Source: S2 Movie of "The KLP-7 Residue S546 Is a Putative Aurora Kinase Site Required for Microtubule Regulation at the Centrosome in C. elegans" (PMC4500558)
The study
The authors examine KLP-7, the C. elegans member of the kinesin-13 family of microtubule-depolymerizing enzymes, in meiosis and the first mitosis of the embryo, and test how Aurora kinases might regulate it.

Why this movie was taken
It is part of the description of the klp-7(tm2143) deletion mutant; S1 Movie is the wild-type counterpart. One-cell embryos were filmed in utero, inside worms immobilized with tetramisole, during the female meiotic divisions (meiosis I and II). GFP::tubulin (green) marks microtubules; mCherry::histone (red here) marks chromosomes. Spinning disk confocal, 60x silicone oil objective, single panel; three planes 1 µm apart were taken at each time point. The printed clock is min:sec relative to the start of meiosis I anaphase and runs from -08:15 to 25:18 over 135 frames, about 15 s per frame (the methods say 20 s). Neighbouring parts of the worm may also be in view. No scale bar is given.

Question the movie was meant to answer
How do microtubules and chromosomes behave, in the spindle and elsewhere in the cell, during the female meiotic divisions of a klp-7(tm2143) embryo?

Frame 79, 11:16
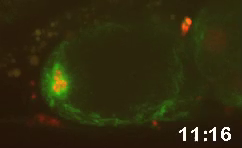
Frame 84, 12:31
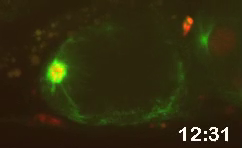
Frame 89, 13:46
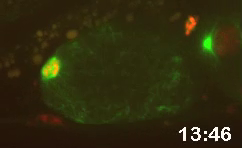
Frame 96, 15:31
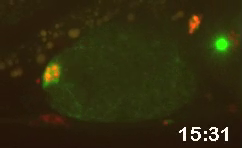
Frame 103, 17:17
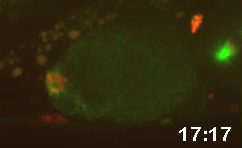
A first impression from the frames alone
The cortical microtubule network survives anaphase I but is dismantled around the meiosis II opening, without KLP-7. GFP::tubulin bundles and mesh persist through 03:00-05:00 and to about 12:46, then fragment by 13:46 and are mostly gone by 14:31-16:31. Focus alone is a weak explanation: a large autofluorescent granule beside the oocyte and the lobed shape of the neighbour's histone body look alike at 03:45-07:00, when the network is abundant, and from 13:46 on, when it is vanishing. Some other depolymerizing, severing or cell-cycle-controlled activity therefore seems to switch on only in meiosis II (inference).

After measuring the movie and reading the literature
Extra cortical microtubules vanish late in meiosis II
In the one filmed worm egg lacking the microtubule-destroying motor KLP-7, the extra microtubules under the cell surface last through the first meiotic division but nearly disappear within about two minutes late in meiosis II, while diffuse tubulin in the cell's interior brightens.

Two needed tests could not be run: a second klp-7 embryo, and a full-depth stack. Everything below is 1 of 1 mutant embryo in the imaged planes.

Without KLP-7 this egg carries a dense cortical array of microtubules. It occupies 17.7% of lower-cortex pixels in metaphase I, dips to 14.0% in anaphase I, recovers to 18-19% from 02:00 to 07:30, and stands at 16.7% in metaphase II. It then falls to 11.3% at 13:00-13:45 and 2.7% at 14:30-15:15. Faint fibres remain at the most sensitive threshold, so this is near-complete, not total, loss. The top cortex is too sparse to judge.

A focus shift at frames 85-88 overlaps the onset. It does not carry the result: at equal sharpness the array covers 18.2% early and 2.5% late, and poorly focused frames still read 15.8%. Most late frames are sharper than any early frame, so matching is partial, and a roll of the cell is not excluded. Bleaching is: the whole-cell mean holds while interior green rises. That rise fits release of tubulin but partly follows focus.

The contrast between the divisions is strong here. When the spindle has shrunk to half its peak, the cortex keeps 73% of its index in meiosis I and 17% in meiosis II; at a fifth, 106% and 13%. So cortical loss is not just a companion of spindle shrinkage.

Staging needs tightening. The array is strong at the start of meiosis II. Loss begins as the meiosis II spindle compacts and meets the cortex and is done before 15:31, which Fig 1B labels anaphase II.

A depolymerizing activity that switches on only in meiosis II is an untested mechanism. Right-end bundles already thin after anaphase I and re-form, and less nucleation, less rescue or a lost stabilizer would look the same. Fixed wild-type embryos in Fig 1D, one per stage, look sparser in anaphase II. The simplest reading is a mutant with more polymer on a roughly normal schedule. Chance fluctuation remains possible, since cortical levels vary over time in a related background.

The paper says ectopic microtubules were seen throughout meiosis I and II and quantifies only metaphase; S1 Fig shows only mitosis. The nearest paper opened reports klp-7(RNAi) streaming persisting well into metaphase II. New here is the timed loss of the array itself. Gigant 2017 could not be opened. The useful test is full-depth imaging of several klp-7 eggs through both anaphases, with and without a block to meiosis II exit.

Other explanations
1. Focus or cell-roll artefact. For: sharpness jump at frames 85-88. Against: matched-focus frames 18.2 versus 2.5, poor-focus frames still 15.8, loss at steady focus, two separate cortical regions. A roll of the cell cannot be fully excluded without a full stack. About 10% as main cause.
2. A new severing or depolymerizing activity switched on only in meiosis II (first reader). No test here separates it from less nucleation, less rescue or loss of a stabilizer. Against 'only': right-end bundles already thin after anaphase I (threshold 9: 10.5 metaphase I, 9.6, then 4.8; back to 10.0 in metaphase II), and the lower-cortex index dips to 0.73 at 01:00. For a meiosis II specificity: the lower cortex recovers fully in meiosis I. Tomography of wild-type spindles attributes the early anaphase change mainly to turnover, not cutting (PMC8225387). About 12%.
3. Embryo-specific fluctuation unrelated to meiosis II exit. One embryo cannot exclude it; the fall is outside the earlier range (10.9-22.5). About 8%.
4. Yolk, mitochondria or ER repositioning (PMC11288632): may brighten the interior, does not readily remove discrete cortical bundles. About 4%.
5. Bleaching: whole-cell mean steady. About 1%.

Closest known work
Nearest: PMC11288632 (opened). Same: klp-7(RNAi) raises cortical microtubule mass, and excess streaming persists 'well into metaphase II'. Differs: tracks sperm contents. Left as new: direct timing of loss of the cortical array itself, its contrast with meiosis I at equal spindle decline, in a klp-7 deletion (1 embryo).
PMC4500558 (source, opened): same embryo, excess cortical microtubules, loss not stated.
PMC10569601 (opened): subcortical microtubules in klp-7 and zyg-9 depletion, meiosis I; KNL-1/BUB-1/CLS-2 patches absent in meiosis II; meiosis II comparison left for future work.
PMC9851561 (opened): zyg-9/tac-1, raised cortical microtubules in meiosis I, variable over time.
PMC7328010 (opened): zyg-9, meiosis I.
PMC7571700 (opened): cites katanin as needed for complete disassembly of the meiosis II spindle.
PMC8225387 (opened): spindle turnover in wild type.
PMC5068946 (opened): katanin MEI-1 kept active until meiosis is complete.
Not opened: Gigant 2017, PMC5450848, not in the open collection; it is the most relevant klp-7 oocyte paper.

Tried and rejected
Bleaching (whole-cell mean steady). Focus as the whole cause (matched-focus and poor-focus windows). Diffuse background hiding filaments (ring mean itself falls 29.5 -> 24.1). S1 as a positive control failed: wild-type live signal sits at the index floor. Interior brightness as a clean readout of soluble tubulin was downgraded (r = 0.83 with focus). S1 Fig as a klp-7 control failed: mitosis only. 'Cortical loss simply follows spindle shrinkage' was rejected: at equal spindle decline meiosis I keeps the array. Searches for a published timed loss at meiosis II exit found none.

